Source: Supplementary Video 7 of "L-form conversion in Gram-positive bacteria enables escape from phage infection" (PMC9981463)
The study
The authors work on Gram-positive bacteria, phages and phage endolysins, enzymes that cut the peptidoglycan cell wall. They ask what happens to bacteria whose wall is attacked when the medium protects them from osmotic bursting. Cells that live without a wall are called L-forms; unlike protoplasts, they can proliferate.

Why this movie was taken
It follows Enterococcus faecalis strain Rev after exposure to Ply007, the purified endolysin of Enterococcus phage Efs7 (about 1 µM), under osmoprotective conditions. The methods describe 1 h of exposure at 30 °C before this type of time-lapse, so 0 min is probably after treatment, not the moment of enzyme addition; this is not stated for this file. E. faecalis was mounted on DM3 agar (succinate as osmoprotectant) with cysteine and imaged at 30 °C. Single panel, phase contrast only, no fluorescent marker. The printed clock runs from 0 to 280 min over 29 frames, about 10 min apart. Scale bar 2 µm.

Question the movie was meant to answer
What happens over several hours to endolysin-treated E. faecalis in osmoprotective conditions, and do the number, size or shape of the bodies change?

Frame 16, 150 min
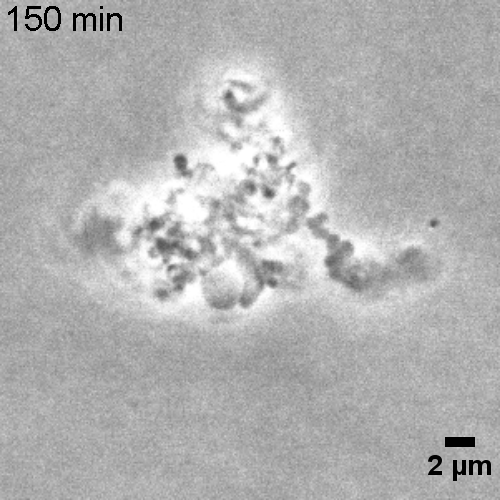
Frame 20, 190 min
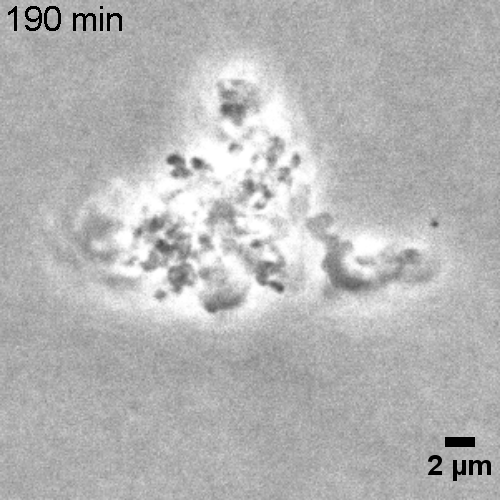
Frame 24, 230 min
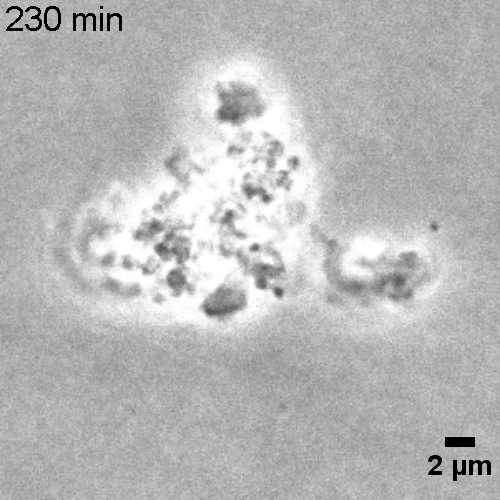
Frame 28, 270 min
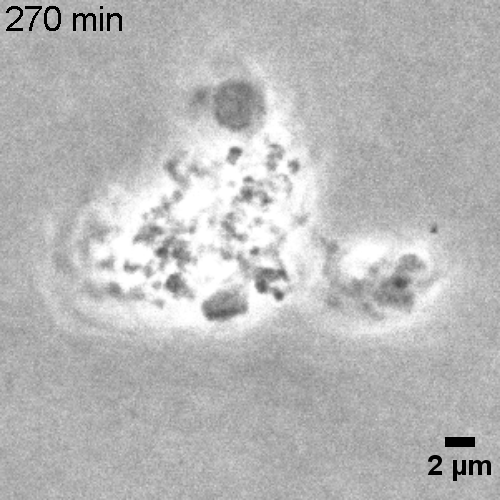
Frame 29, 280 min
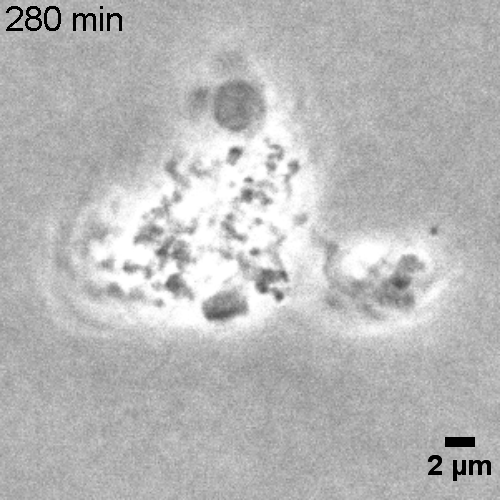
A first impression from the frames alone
Lobed body abruptly becomes one large sphere, then pales. Seen: a body with separate dark lobes at 240 min is one round body about 3.2 µm wide at 250 min, grows to about 3.5 µm by 260 min and keeps paling to 280 min. Faint material lies just outside the lobed body at 240 min, and a small side body is present from 250 min. This reverses the fragmentation seen elsewhere. Inference: touching lobes may have fused, or one folded cell may have lost its last wall restraint. Fusion would mix genomes from different cells, a consequence not raised in the notes. A slight focus change at 250 min could exaggerate the darkening but hardly the change of outline.

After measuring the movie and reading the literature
Lumpy body replaced by one sphere, cause unknown
In one 10-minute step, seen once, a lumpy Enterococcus body treated with a wall-cutting enzyme is replaced by one smooth sphere with a small body beside it; whether a cell rounded up, another moved into view or several fused cannot be told.

The test that would decide this finding came out empty. If the sphere were the lobed body after rounding, dark patches might persist inside it; their correlation across the step, 0.66, is no better than with rotated patches, while the previous pair of frames passes the same test. That the two are one body rests on position alone, in one event.

The change of image is real. After endolysin has cut the wall, E. faecalis in protective medium forms a pile of small dark bodies with a few large ones at its edge. From 200 to 240 min the body at the top is lobed, about 2.9 µm across and nearly constant. At 250 min a smooth disk of 3.27 µm lies in its place, grows to 3.53 µm and pales. A small side body appears in the same interval; faint material at upper left starts one frame earlier. Neighbouring cells keep their sharpness and the stage hardly moves, so a refocus of the field is not the cause.

The cause is untested. My leading reading, at about 45%, is one deformed wall-less cell relaxing to a sphere. The apex started as a curled outline that filled in as a unit, and L-forms of other species deform and resolve by scission. Whether the side body was shed is a guess. Close behind is a sphere moving locally into the focal plane (30%). Release from a last wall remnant (13%) fits the abruptness but no wall is visible. Fusion (10%) needs lobes that were separate cells, which nothing shows, so the proposed genome mixing is unsupported.

Several measurements count against a simple story. The sphere loses 35% of its contrast where swelling alone predicts about 15%. A second large body, at the lower edge, also turns round, but during the movie's largest image shift. None of five other movies repeats the abrupt step. In Video 2 one large Listeria L-form rounds over hours, and in Video 6 fresh E. faecalis cells round within minutes.

The paper prints the lobed state at 180 min and the sphere at 280 min in Fig. 3k without comment. Its other panels show large smooth spheres as the ordinary form of E. faecalis L-forms, which makes the end state unremarkable. E. faecalis protoplasts are also known to enlarge. What remains new is one unexplained abrupt step. A membrane dye with z-stacks every minute, in two-colour cells, would separate the readings.

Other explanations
1. Local z-movement or replacement by another sphere: about 0.30. For: the failed identity test; side body and upper material also appear at 240-250 min without visible precursors; apex partly out of focus early. Against: other cells stay in focus, position is kept, no lobed outline remains visible.
2. Loss of the last wall restraint: about 0.13. For: abrupt, then swelling; faint material one frame earlier; the paper's text and cryo-tomograms show extrusion through wall lesions. Against: no wall marker, no ghost sacculus seen, event over 4 h into the film.
3. Fusion of several cells: about 0.10. For: several lobes become one outline; wall-less bacteria can be induced to fuse. Against: lobes never shown to be separate compartments; no content marker.
4. Global focus change, drift or splice: about 0.02.
Shade-off and halo may exaggerate the lobes and the paling under any of these.

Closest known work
Nearest: PMC5123018 (opened, keyword passages): Listeria L-forms go from spherical to irregular, make protrusions and daughters, and some stop budding but keep enlarging. Same: irregular and spherical states, vesicles. Differs: species, opposite direction stressed. Left as new: only one abrupt lobed-to-sphere step in E. faecalis, n = 1, identity unproven.
PMC4244569 (opened, passages): excess membrane drives deformation and scission; cells stay spherical with cerulenin. Same: physical basis. Differs: no E. faecalis endolysin case in the passages read.
PMC7264237 (opened, passages): E. faecalis protoplasts enlarge with vacuoles and finally lose spherical shape. Same species; differs: penicillin medium, 65-73 h, much larger cells, opposite direction.
PMC9430406 (opened, passages): marker-proven fusion of actinobacterial L-forms, induced by physical, chemical or lipopeptide means. Differs: no fusion shown here.
PMC7590531, PMC6946640 (not opened, abstract openings only): E. faecalis protoplast enlargement.
PMC9981463: source, opened.

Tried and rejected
Texture persistence as proof of identity: failed (5 of 21 rotations matched or beat the true value, while the 24-25 control beat all 21). Lower body as a second clean example: downgraded, because it coincides with the largest image shift and sharpness change. Global focus, drift, splice: rejected. Scan banding as the cause of the lobes: gy/gx is 1.38 and 1.31 at frames 21 and 25 but 1.03, 0.97, 1.13 at 22-24 while lobes remain, so banding may sharpen stripes but is not the cause. Pure dilution: predicts about -15%, measured -35%. Circle fit on lobed frames is unreliable (1.3-2.8 µm), threshold areas used instead. Automatic outline of the Video 2 body leaked and was discarded, comparison is visual. Automatic count of large bodies failed: it found none in frames 22-29 although the sphere is plain, so no count is drawn from it. First outline script crashed and was rerun.

